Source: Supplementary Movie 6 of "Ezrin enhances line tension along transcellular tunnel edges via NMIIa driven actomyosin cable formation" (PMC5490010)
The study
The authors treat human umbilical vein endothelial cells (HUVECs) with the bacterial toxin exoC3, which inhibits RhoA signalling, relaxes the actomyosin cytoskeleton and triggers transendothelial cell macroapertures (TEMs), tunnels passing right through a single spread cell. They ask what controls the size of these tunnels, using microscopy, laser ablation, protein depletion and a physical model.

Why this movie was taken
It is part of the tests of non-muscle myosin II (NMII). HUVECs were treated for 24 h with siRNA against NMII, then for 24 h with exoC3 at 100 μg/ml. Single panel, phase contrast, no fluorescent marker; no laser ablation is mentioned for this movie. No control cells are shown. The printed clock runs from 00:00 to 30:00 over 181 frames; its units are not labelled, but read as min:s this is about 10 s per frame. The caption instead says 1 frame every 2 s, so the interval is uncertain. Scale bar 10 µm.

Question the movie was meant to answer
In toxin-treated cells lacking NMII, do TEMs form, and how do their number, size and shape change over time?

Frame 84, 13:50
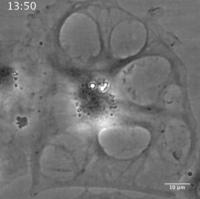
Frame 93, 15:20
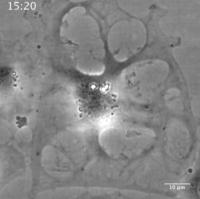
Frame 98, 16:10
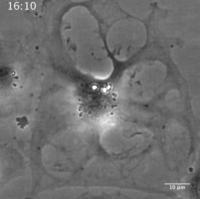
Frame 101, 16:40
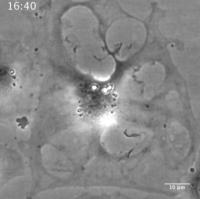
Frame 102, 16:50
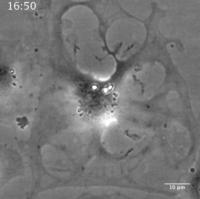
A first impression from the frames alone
A stalled tunnel grows again at both ends after a second breach and stays a long capsule instead of rounding up. Seen: growth had slowed at about 16-18 µm. A separate rounded lobe then appeared at the nuclear edge (14:00-14:10) and became continuous with the tunnel by 14:30. The outer pole advanced over the same interval, and the outline reached about 32 µm by 16:10. The waist smoothed, but the shape stayed elongated for minutes, until lamella fronts entered. Established: a rim under strong line tension should pull a merged hole toward a circle, and a single opening is expected to stall once. Inference: merging removed rim resistance and restarted opening. Failure to round suggests weak rim tension, which could be the signature of missing NMII, or else confinement by thick cytoplasm and arms. This bears directly on what limits size and shape.

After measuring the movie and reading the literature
Cell tunnel regrows through bulges at both ends
In one toxin-treated, myosin-II-depleted endothelial cell, one slowing round hole lengthened into a capsule when bulges pushed out at two opposite ends; fusion with a second hole was not shown, and why it happened was not tested.

The tests that would settle the cause could not be run: there is no rim marker, no siControl movie and only one event. What follows is one tunnel in one cell, out of five followed frame by frame here.

Toxin-treated endothelial cells open tunnels whose growth is thought to stop as an actomyosin cable matures around the rim. In this siNMII cell one tunnel seemed to stall, fuse with a second breach and lengthen at both ends without rounding. The long shape is real; the fusion account is not established.

The outline went from 17 µm long and nearly round (aspect ratio 1.10, frame 82) to about 32 µm and 2.1 (frame 98), at a width of 15-16 µm. The stall needs correcting. The upper rim slowed to 0.4-0.7 µm/min, but the nuclear rim never stopped, and it sped up from frame 83, before the lobe the reader noted. Its dark edge faded and scalloped at frames 83-84 and the lobe grew on from there. No wall is evident at frames 84-86, but a dip at frame 87 equals the weakest true septum in this cell, and a connectivity test failed its own control. A brief second breach stays possible.

The upper pole advanced as a bud with a cusp, 10-30 s after the lower speed-up. Rim just to its right (x=84, 86) and both flanks hardly moved. Against a purely local event, rim farther right (x=90) moved 1.15 µm/min at the same time. Local giving-way of the rim at two sites is my preferred reading at about 50%; whether one site triggers the other is untested.

Staying elongated is not shown to be a myosin signature. Elongated or lobed tunnels appear by eye in the toxin-only movie and in ezrin-depleted cells, and another tunnel in this same cell was round, 1.03-1.07. A neighbour was 1.55-1.72 with no merger seen. Without matched control measurements a contribution of NMII loss cannot be excluded. Confinement by thick cytoplasm and neighbouring tunnels is plausible but inferred. The upper corner smoothed at frames 97-101, so some rounding occurs.

The paper uses the movie only for giant, heterogeneous tunnels. It shows that cutting the rim widens a tunnel toward the cut and that a second cut restarts growth. This event resembles that without a laser. Tunnel fusion and aspect ratio were not found in its text, nor by keyword in the caveolin-1 paper. I rate it one spontaneous case of a known behaviour. All rates assume the printed clock.

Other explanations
1. Separate second breach that fuses (about 20%). For: rounded lobe, cusps, -1.0 dip at f87. Against: no comparable dip at f84-86 and continuous front. A wall lasting under 10 s or thinner than 0.38 µm would be missed.
2. Whole-rim release or a cell-wide tension rise restarting both poles (about 15%). For: near-simultaneous restart; x=90 also moved. Against: x=84, 86 and the flanks did not. These two causes cannot be told apart here.
3. Anisotropic opening into thin cytoplasm without rim failure (about 15%; may act together with the main explanation). For: lower rim never stopped; bottom tunnel had AR 1.55-1.72 at f82-86, with no merger seen in a check. Against: cusps and speed-up.
4. Failure to round as a signature of missing NMII: not supported, not excluded. Elongated or lobed tunnels occur in exoC3-only movie 1 (by eye) and siEzrin, and one tunnel here was round (AR 1.03-1.07). No matched siControl measurement exists, and AR was not measured in the other movies.

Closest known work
Nearest, opened: PMC5490010 (the source). Same: rim damage restarts growth, directional widening, weaker size control without NMII. Differs: damage is by laser and shape is not measured. Left as new: one unprovoked example with regrowth at two poles. PMC10959525 (caveolin-1; opened by keyword only): same kind of tunnel; no hit for elongation, merging or reopening in its text. PMC8222397 (search abstract only): pillars make polymer dewetting holes non-circular, a physical analogue. PMC4510701 (search abstract only): gap geometry in epithelial closure. Maddugoda 2011, Gonzalez-Rodriguez 2012 and Fedorov & Shemesh 2017 were not read, so they may contain similar examples.

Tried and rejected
Lower-pole tracking in a check jumped to the perinuclear band and was discarded, with the lobe-line minima based on it; replaced by a check (columns x=79, 89, 91, 95 stick at the old edge and are not used for pole speed). Contours after f103 rejected (leak). f72 trace of the right tunnel leaks. Threshold-connectivity test failed its positive control. Drift, duplicates and flicker checked. Not possible here: rim actin imaging, siControl comparison, forced merger, finer time steps.

